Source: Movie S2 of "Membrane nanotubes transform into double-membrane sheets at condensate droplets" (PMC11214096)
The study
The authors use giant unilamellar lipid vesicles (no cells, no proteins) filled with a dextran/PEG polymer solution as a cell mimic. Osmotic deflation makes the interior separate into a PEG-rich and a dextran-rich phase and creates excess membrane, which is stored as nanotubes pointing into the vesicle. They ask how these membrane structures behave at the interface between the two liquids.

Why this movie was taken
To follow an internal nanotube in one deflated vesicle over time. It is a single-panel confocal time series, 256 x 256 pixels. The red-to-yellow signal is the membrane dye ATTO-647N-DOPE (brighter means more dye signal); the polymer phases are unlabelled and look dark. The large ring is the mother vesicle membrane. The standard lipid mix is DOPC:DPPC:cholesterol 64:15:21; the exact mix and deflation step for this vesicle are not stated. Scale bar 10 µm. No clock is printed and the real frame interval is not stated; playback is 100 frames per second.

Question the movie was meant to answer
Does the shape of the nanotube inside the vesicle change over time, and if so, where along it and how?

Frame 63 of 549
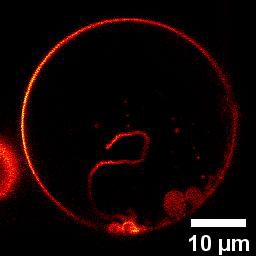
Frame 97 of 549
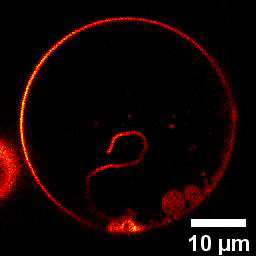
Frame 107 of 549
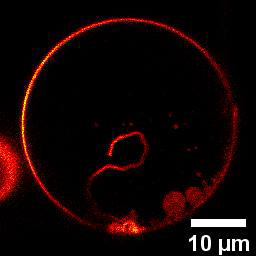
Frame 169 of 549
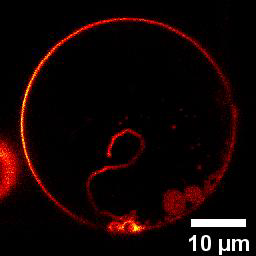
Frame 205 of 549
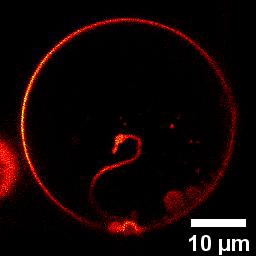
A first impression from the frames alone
The sheet may open at a site that had been bending repeatedly long before. Seen: the free arm kinks or hooks about 2.5-3 µm behind its tip around frames 63, 97-110 and 126. It straightens near 141, then bends there again, with a sharp corner at 188. The filled patch first appears at a bend about 3 µm behind the tip (201-205), not at the tip or foot. Inference: the repeated bend and the nucleation point may be the same material site, for example a neck, a slightly widened segment or a lipid heterogeneity that is soft and lowers the flattening barrier. Alternatively, bending itself, or two close stretches of tube adhering to the interface, triggers flattening. The notes treat each kink as an independent thermal fluctuation.

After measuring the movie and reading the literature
Sheet opens at a bend behind the tip
In one vesicle, the membrane tube began to flatten about 3 µm behind its free tip, at a spot sharply bent for roughly the previous 20 frames; earlier it bent no more than its neighbours overall, so a long-standing weak site is not supported.

The deciding test for this idea, many tubes traced before they open, cannot be run here. There is one opening of a simple tube, and none of the three other movies opened repeats the link. What follows describes 1 event.

The question is whether the opening place had been marked out by repeated bending long before. I traced the tube from its tip in 202 of frames 1-204.

Two parts hold. First, the sheet does not start at the tip: the first excess of dye and width, at frames 201-204, lies 3.0-3.6 µm behind it, and a bare end still projects at frame 208. The paper's 'end region' allows this, but its explanation, the highly curved end, and its sketch put the disk at the end. Second, at most of the named frames the arm's sharpest bend was indeed 2.3-3.6 µm behind the tip.

Taken over all frames, however, the site is ordinary. Up to frame 180 it bends as much as an average piece of the arm (0.207 against 0.206 per µm) and varies slightly less. The strongest sustained bend is near 3 µm in 4 of 10 blocks of 20 frames and farther back in the other 6. Bends forget their position within 16-32 frames. An artificial hinge bending 30% more would have ranked at the 96th percentile; one of 10% would have been missed, so a weak hinge remains possible. A faint bright crest lies 3.7-4.1 µm back in frames 63-180, which counts somewhat against my reading, but it does not stay in place and no bulge or side branch is seen.

What remains is short-term. In frames 181-200 the site is bent in 85% of frames, and its mean curvature is the arm's maximum. Yet 8-10 µm behind the tip the tube is just as bent at that time and opens nothing. By standard elasticity such bends cost little energy (inference).

Timing has a confound: the signal of side vesicles starts falling around 193-197, before opening, so a focal or vesicle-wide change may have accompanied or triggered it.

In S3 the sheet opens at or beside a branch, by eye; in S4 the shrinking sheet ends at the free end; S1 does not resolve tubes. Tubule junctions are known bulging sites elsewhere.

Best reading: a bending, curling arm that opened off-tip where it happened to be bent. Seen: off-tip opening and short-term coincidence. Untested: any cause.

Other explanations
1. Bending, or nearness of stretches across a bend, triggers flattening (about 15%). For: coincidence in 181-201; by 203-208 the patch fills the inside of the corner. Against: equal or sharper bends at 6-14 µm opened nothing; no self-contact at onset; 1 event; small energy estimate (inference). 
2. Persistent material site - neck, wider segment, lipid patch or unresolved side branch (about 12%). For: recurrence at 2.3-3.6 µm at the named frames and in 4 of 10 blocks; dye crest at 3.7-4.1 µm; S3 opens at a branch; a hinge under about 20% would escape the test. Against: no excess curvature or variance; width at 3.3-3.7 µm up only about 1-2%; no side branch in straightened averages before 197; the crest does not stay put; the paper notes that scanning across the domed interface gives intensity differences; liquid-disordered mix and FRAP half-times of seconds argue against a lasting lipid patch (inference). 
3. A vesicle-wide change in pressure, interface shape or focus sets the moment (25-30% for timing only, compatible with the others). For: side-vesicle signal falls from about 193. Against: it could be focus alone; a dip to 70 at frame 46 passed without a sheet. 
4. Sheet merely comes into focus: rejected, the patch grows from about 1.8 to 7.8 µm2 (201-226) while the tube is consumed (supplied frames). 
5. Something else: about 8%.

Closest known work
Nearest: PMC11214096 (source, opened): the same event, called end-region flattening, with branching as the alternative. Left as new: in this 1 event the opening is 3.0-3.6 µm behind the tip and at a bend held for about 20 frames. 
PMC11900186 (opened, selected passages): tension-driven bulges on membrane tubules prefer three-way junctions and tips; same idea of favoured sites, nearer to S3. Differs: spherical bulges, no liquid interface, junctions rather than bends. 
PMC6465328 (opened, selected passages): review of nanotube patterns in the same polymer system; passages read do not treat a sheet-opening site. 
PMC4956757 (not opened, abstract only): stiffness of I-BAR nanotubes from shape fluctuations; no sheets. My searches returned no paper on bend-localised tube-to-sheet opening.

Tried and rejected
Curvature kymograph; mean, SD and high-pass SD against sliding arm windows: site ordinary before 180. Added on checking: artificial hinge of 1.1-1.5x and block bootstrap, which shows the null excludes a strong hinge only. Space-time correlation: no long-lived hinge. Dye and width excess: no stable mark; position-corrected fit too wide near onset. Straightened averages: no side bump before 197. Ranking of 20-frame bends along the whole tube: many as strong without sheets. S3 skeleton branch tracking failed, so S3 is by eye. Sheet-scar reopening from S4 to S3: S4 ends at a plain free end and the order of the movies is not stated; dropped. Traced length falls from about 26.5 to 24.4 µm before onset, but the trace ends at a fixed image row, so true shortening is not claimed. Not possible here: repetition over many tubes, super-resolution of the site, 3D check of focus.

